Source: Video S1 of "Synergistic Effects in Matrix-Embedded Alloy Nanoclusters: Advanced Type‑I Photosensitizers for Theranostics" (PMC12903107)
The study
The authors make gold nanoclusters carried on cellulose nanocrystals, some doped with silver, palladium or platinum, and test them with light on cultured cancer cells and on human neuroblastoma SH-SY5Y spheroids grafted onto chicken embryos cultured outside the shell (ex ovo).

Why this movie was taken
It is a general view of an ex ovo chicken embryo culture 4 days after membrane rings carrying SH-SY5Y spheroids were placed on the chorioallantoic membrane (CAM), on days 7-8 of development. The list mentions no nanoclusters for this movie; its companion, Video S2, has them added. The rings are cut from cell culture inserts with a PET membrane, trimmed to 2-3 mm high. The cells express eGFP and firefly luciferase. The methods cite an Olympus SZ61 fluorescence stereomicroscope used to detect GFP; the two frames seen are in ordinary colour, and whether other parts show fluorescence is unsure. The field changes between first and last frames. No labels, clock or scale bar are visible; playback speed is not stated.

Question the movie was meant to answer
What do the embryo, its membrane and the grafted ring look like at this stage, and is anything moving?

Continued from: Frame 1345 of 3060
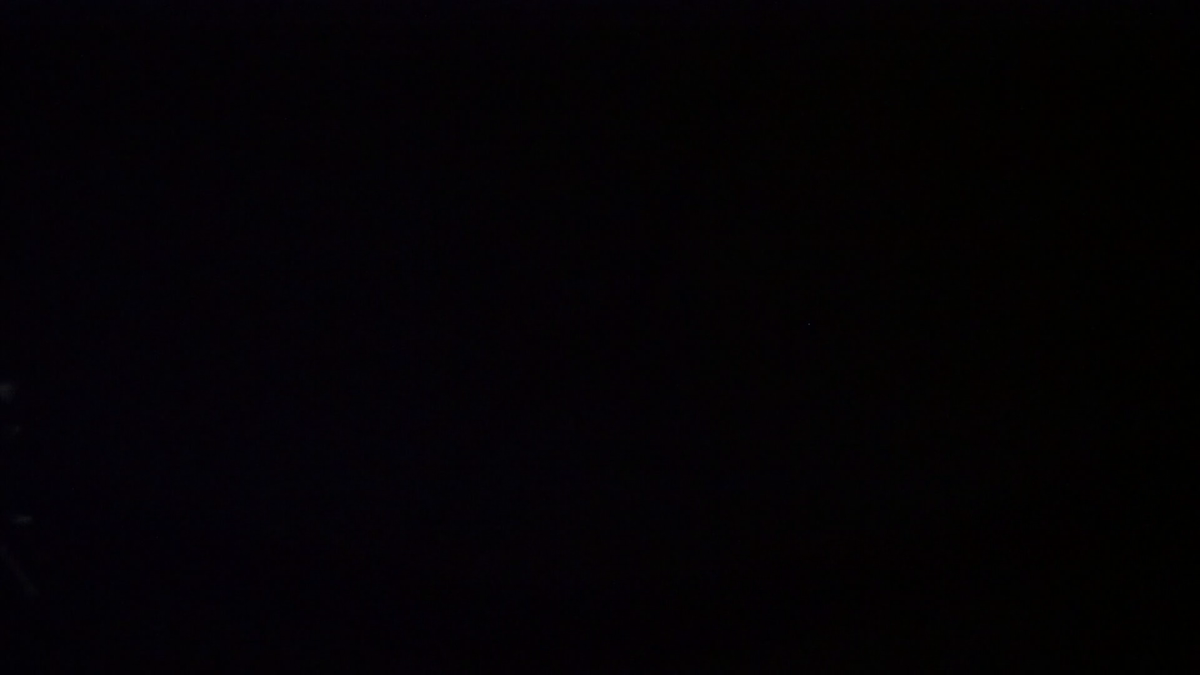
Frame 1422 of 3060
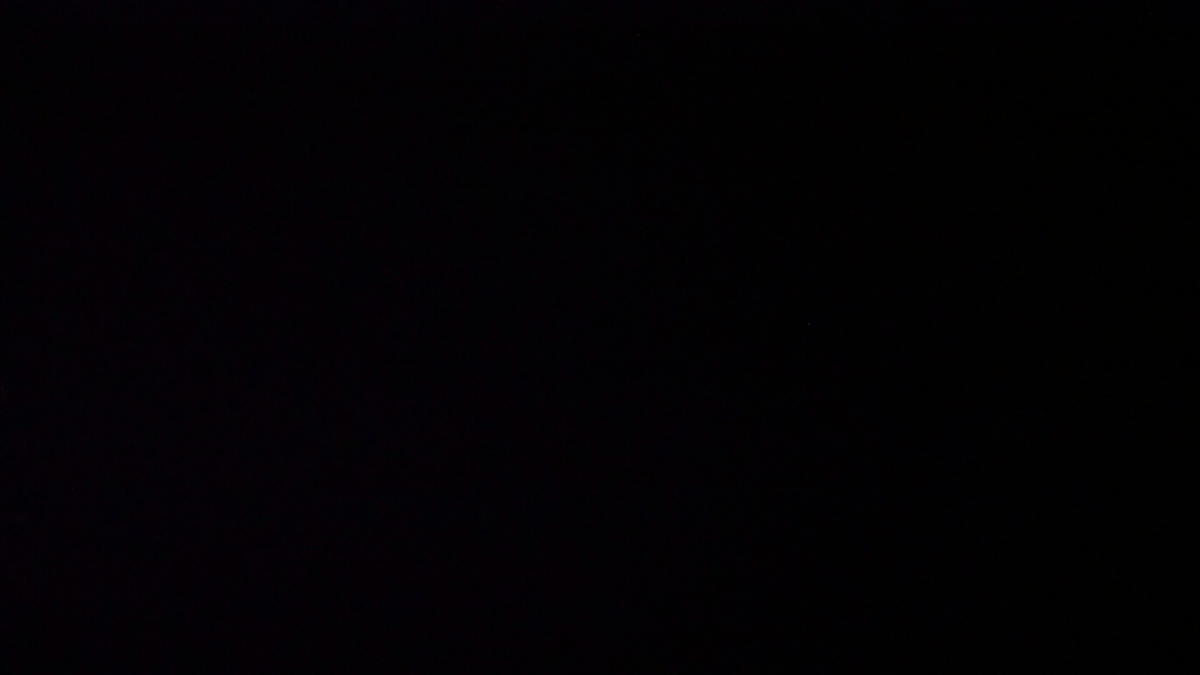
The graft bed cannot be followed in this interval: the trunk's last dim shadow is lost and no vessel, focus or deep-layer movement can be seen, so nothing can be said about circulation or embryo activity. The faint ring reflections nearly vanish, then return weakly in the same places by the end, which suggests that the ring and view have stayed put and the foci probably still lie in the field.

No localised signal appears at those foci. The weak, uneven haze does not follow the graft's layout and fluctuates from moment to moment, so stray light or camera noise explains it better than eGFP, and the one fixed bright speck is probably a faulty pixel rather than a cell. SH-SY5Y cells expressing eGFP would stay dark without suitable excitation, and nothing shows that it has been switched on. The identity and survival of the grafted cells therefore remain untested.

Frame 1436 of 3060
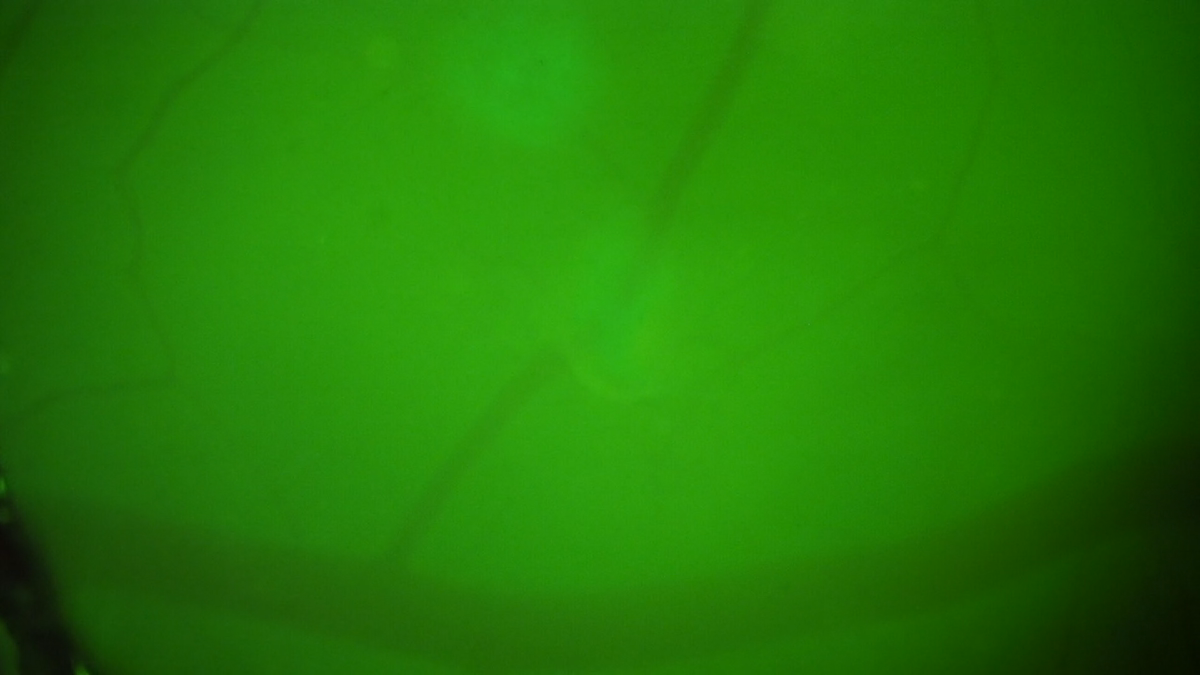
The graft foci now give a signal of their own, the first direct support for SH-SY5Y cells on the CAM. Excitation evidently comes on and the whole field brightens within a few frames, too fast and uniform for new eGFP synthesis. Most of the glow is probably autofluorescence from yolk and membranes, with some leaked light. Vessels stand out as dark lines because haemoglobin absorbs both excitation and emission, so trunk and branches still hold blood.

Two patches stand about 7% above this background: a rounded one over a hazy patch farther along the side branch, and an elongated one over the branch's bend. Both sites were darker than their surroundings under white light, so leaked light scattered by pale CAM would not by itself produce this contrast. They also emit relatively more at shorter wavelengths than the yellowish background, which fits eGFP, although local autofluorescence is not excluded. The elongated patch hides the dark branch beneath it, so its tissue probably lies on top, supporting the earlier reading of the pale haze.

The two vessel tufts flanking the side branch do not stand out in the same way, so convergent vessels alone do not mark eGFP-bearing cells here. The foci and vessels do not visibly move.

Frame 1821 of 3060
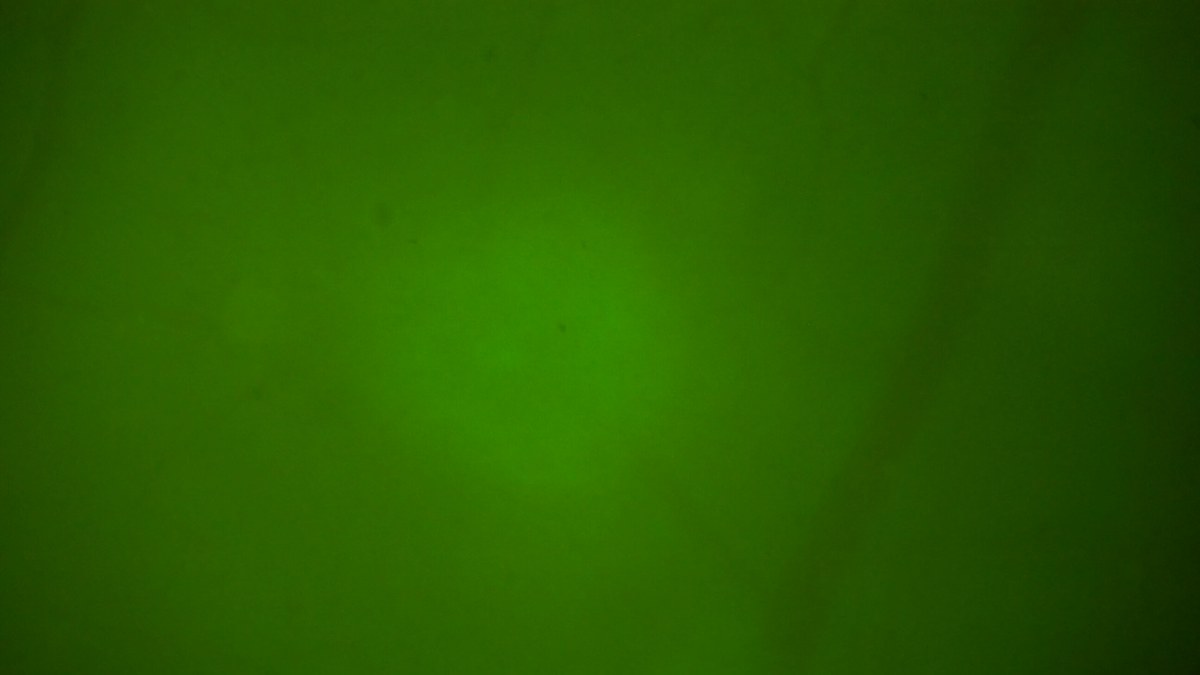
The rounded graft focus keeps its own glow, strengthening the case that it holds SH-SY5Y cells expressing eGFP, although tissue autofluorescence is not excluded and the glow does not by itself show viability. It stays brighter than its surroundings from near the edge of the view to the centre, so it is not an illumination hotspot. Its spacing from a tiny neighbouring spot nearly doubles as it does, so the enlargement is magnification, not tumour growth.

The overall colour balance drifts, which weakens the spectral evidence; the rounded focus still differs from background, but the elongated one does so less clearly before leaving view. Its bright curved rim could be scattering from thickened CAM.

A faint dark line runs from the rounded focus toward the side branch. It is probably the straight vessel that joined this hazy patch to the branch in white light, and not the kinked vessel of the flanking tuft. The tiny spot lies over a second hazy patch nearby. The branch remains dark with blood. The focus's soft edge probably reflects scattering and defocus, so invasion cannot be judged, nor is embryo movement separable from reframing.

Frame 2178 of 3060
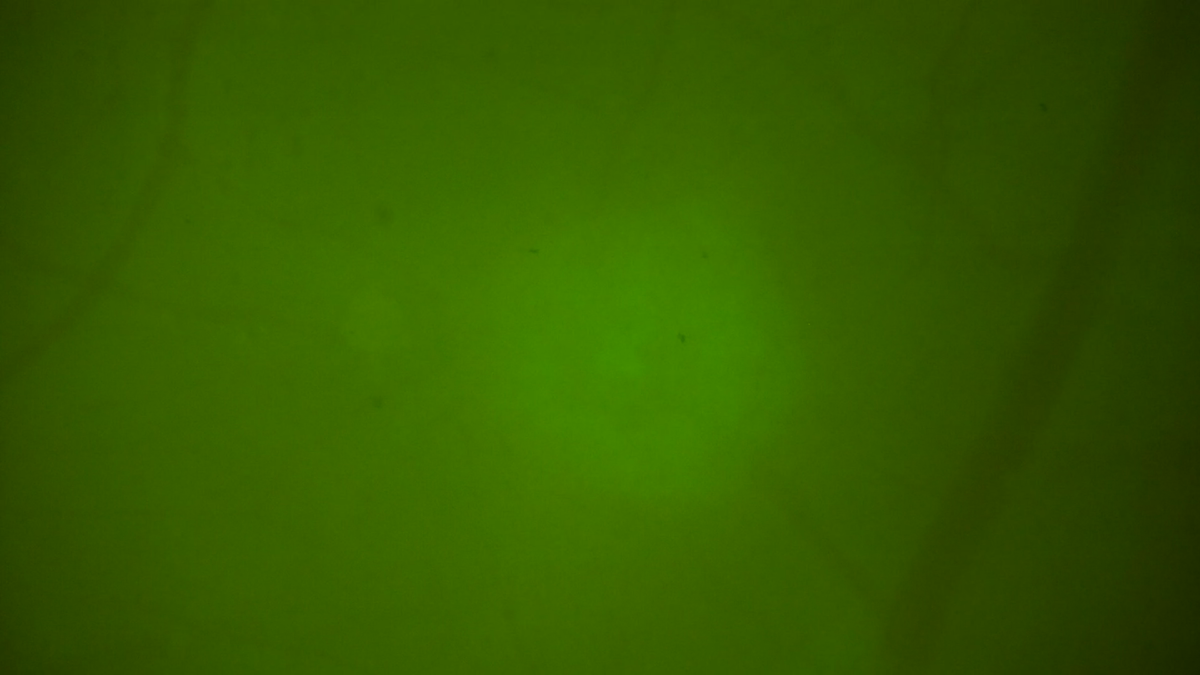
The graft focus neither grows nor fades, and it stays embedded in the CAM's vessel network. Its glow, fine dark surface specks and adjoining side branch move together by about the same distance, mostly in one step, with unchanged spacing. This is probably reframing rather than cell migration. Small back-and-forth offsets around that step could be embryo movement or vibration.

Clearer focus late in the interval adds to the map of its blood supply. Besides the short connector to the side branch, a fine vessel runs from a curved vessel on the opposite side toward the small neighbouring spot, and another faint line descends toward the focus. The graft is therefore probably reached from several host vessels, which fits angiogenic recruitment, though pre-existing CAM branches would look similar.

The focus keeps a slightly brighter core, perhaps thicker or denser SH-SY5Y tissue. The colour balance shifts everywhere late on, yet the focus remains distinct from its surroundings, which fits eGFP without proving it or showing cell viability.

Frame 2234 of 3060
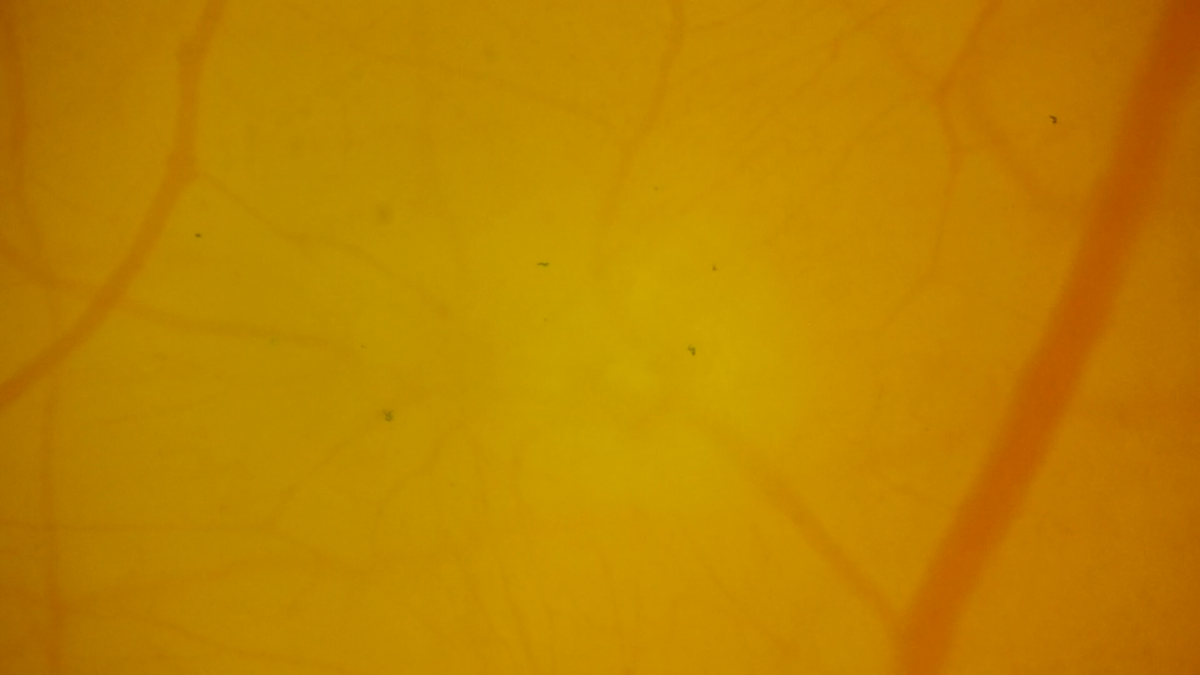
The fluorescent focus lies beside a hub of blood-filled CAM vessels. White light is gradually added to the fluorescence, so the brightening and loss of contrast at the focus do not mean that eGFP has faded. The vessels come out as haemoglobin-coloured lines in the same places as the earlier dark ones. The short connector from the side branch runs into the focus, and the faint descending line proves to be a vessel reaching its upper margin. Other fine branches, from the side away from the branch and from below, meet just outside the glow near the small neighbouring spot.

That layout fits grafted SH-SY5Y cells recruiting host vessels through VEGF-like signals, although inflammation or a second, weakly glowing deposit could produce the offset hub. Most vessels blur out at the rim, probably because pale tissue covers them or because they dive deeper.

The focus still looks pale in white light because its excess over the surroundings remains mainly in the eGFP emission range, about 12% against only a few per cent at longer wavelengths. Continuing excitation explains that better than broadband scattering by thick tissue. Focus, vessels and surface specks shift slightly together, with no visible growth, leakage or resolvable flow.

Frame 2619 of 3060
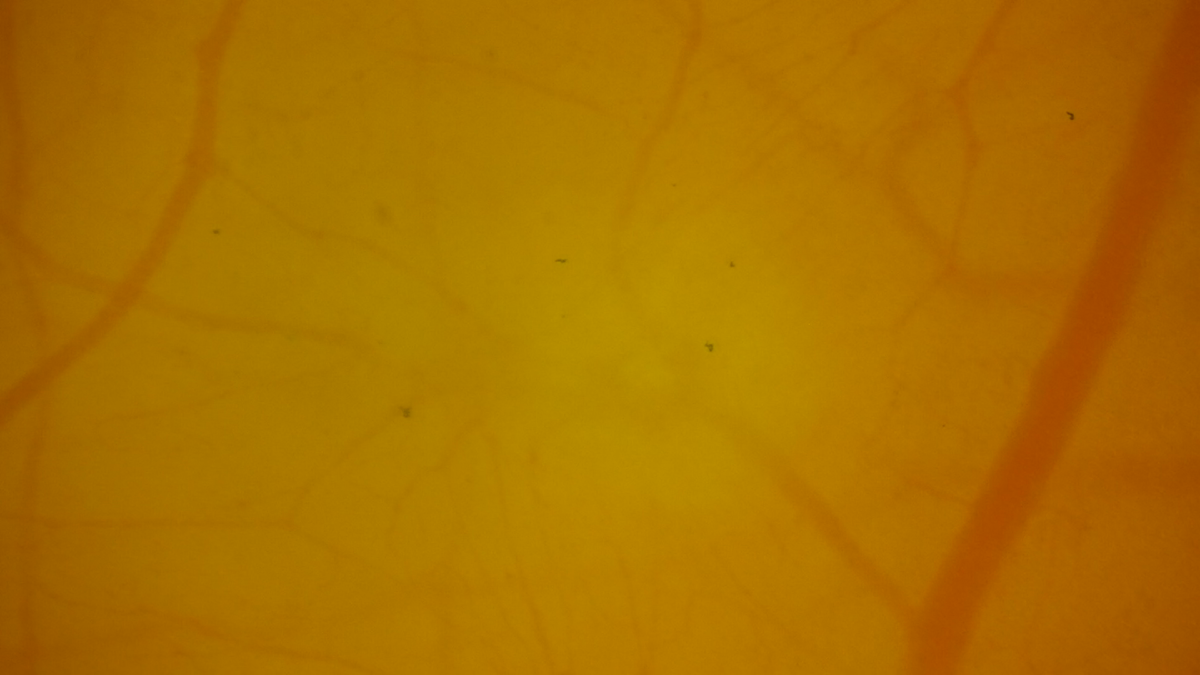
The sheet beneath the CAM slides again under the fluorescent focus, now over more than the trunk's width, so tissue below the graft is still moving. A bent deep vessel travels toward the focus and along the trunk, mostly early in the interval, then stays displaced with little return. Its apparent junction with the trunk slides too, so it passes underneath rather than branching from it; other blurred vessels also shift. This makes a separate sheet, probably yolk sac, more convincing, with embryonic movement or amniotic contraction the likely but unseen driver.

The focus keeps its place among its superficial vessels, suggesting that the graft is anchored in the CAM and not tethered to the layer below. Surface specks repeatedly blur and sharpen, with deep vessels often clearest when the specks are blurred. Refocusing explains this, although the CAM bobbing could contribute. Illumination also falls across the field, so the dimmer focus is not evidence of eGFP loss. No growth, leakage or blood flow can be resolved.

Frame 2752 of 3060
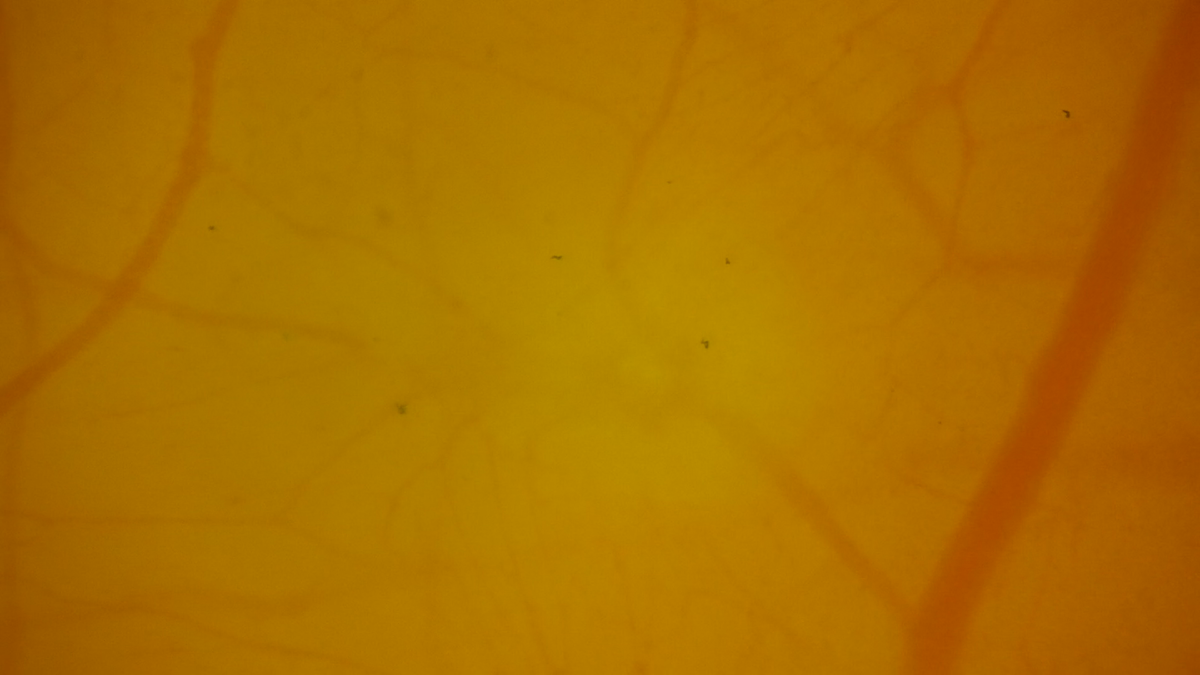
The sheet beneath the CAM keeps slipping, but only slightly. Around the middle of the interval, the bent deep vessel slides along the trunk by roughly a fifth of the trunk's width and then stays there. The blurred vessel across the trunk follows in the same direction. The deep bend now nearly coincides with a superficial branch point that it previously missed, so that apparent junction is probably just an overlap at different depths.

Such a small step could be the deep sheet settling after the larger slide, or a weak embryonic or amniotic movement. Refocusing and a small tilt could produce part of it.

The focus, its superficial vessels and the surface specks drift a little together and almost return, so the graft has not moved within its bed. The hub vessels remain filled, with no clear new sprout, growth or leakage. This span is too short to judge angiogenesis, and blood flow remains unresolved.

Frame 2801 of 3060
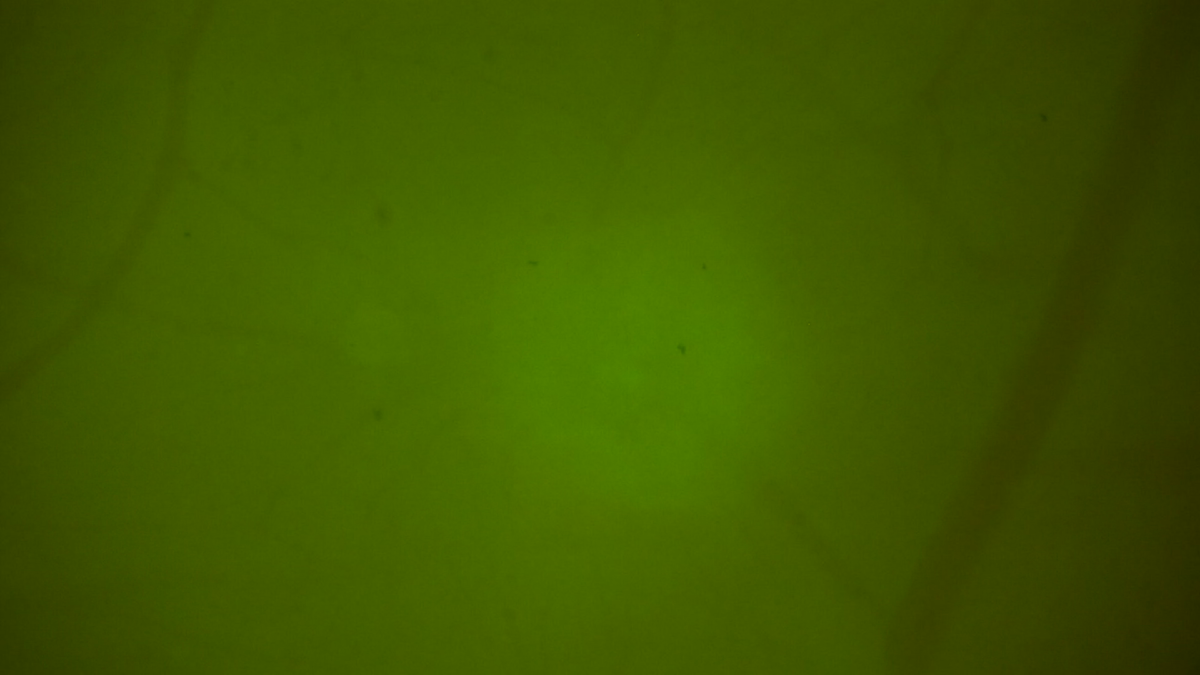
The sheet beneath the CAM slides again, by nearly the trunk's width. Near frames 785 to 797 of the third thousand (2785-2797) the bent deep vessel moves away from the focus and toward the trunk, crossing a superficial branch that stays put, and the deep fork beside it shifts the same way. Surface specks remain sharp in place, so refocusing alone does not explain it; an embryonic movement or amniotic contraction below is likely but unseen.

The fluorescent focus keeps its own glow as the white light is withdrawn, which supports eGFP-expressing SH-SY5Y tissue better than pale, scattering CAM alone. A rounded patch with a slightly brighter core emerges from the background, and its contrast follows the illumination, so new eGFP synthesis is not needed to explain it. Autofluorescence could still contribute.

A fainter glow also becomes visible at the small neighbouring spot, near the end of a host vessel, and may be a second, smaller deposit. The fine hub vessels fade from view while the trunk and main branches remain dark with haemoglobin, so this is lost contrast and not lost perfusion. The branch between trunk and focus still disappears at the glowing rim, consistent with graft tissue lying over it. Focus, trunk and surface specks shift together by a small amount late on, probably reframing. No growth or leakage is evident.

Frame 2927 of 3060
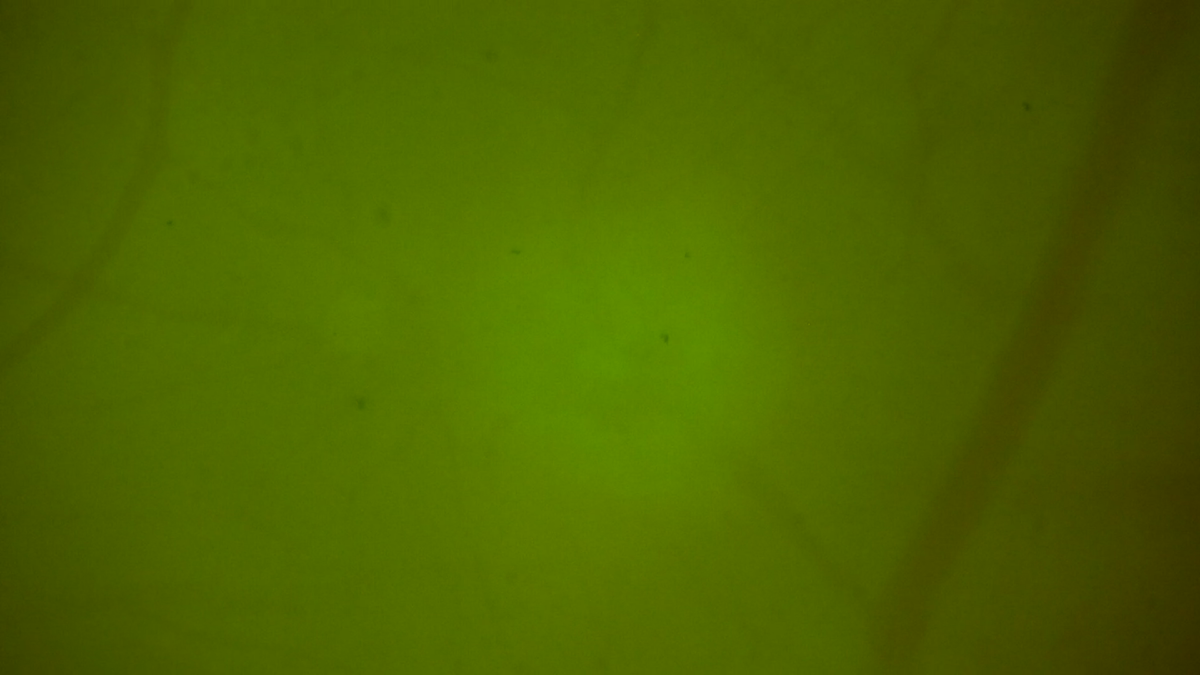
The rounded graft focus shows its clearest glow yet once the white light is almost gone. It stands out with a defined, nearly circular margin, about 29% above its surroundings, and then stays steady until white light returns and lowers its contrast again. This repeat strengthens the case for eGFP-expressing SH-SY5Y tissue over pale CAM that merely scatters white light, although autofluorescence is still possible. The even, rounded outline would fit a compact spheroid-like deposit, with blur hiding any invasive fringe.

The small neighbouring spot also glows, but its spectral balance appears closer to the background than to the focus. That weakens the earlier idea of a second tumour deposit; autofluorescent or scattering CAM tissue is at least as likely.

Trunk and branches fade and reappear with the white light, still filled with blood. In the first few samples the sheet beneath the CAM still appears to slip, by about half the trunk's width along the trunk toward the connector's junction; it then shows no clear further slide, though its vessels are faint in this light. Focus, vessels and most specks shift slightly together, probably through reframing, while two blurred specks stay fixed and so belong to the optics, not the CAM surface. No growth or leakage is evident.

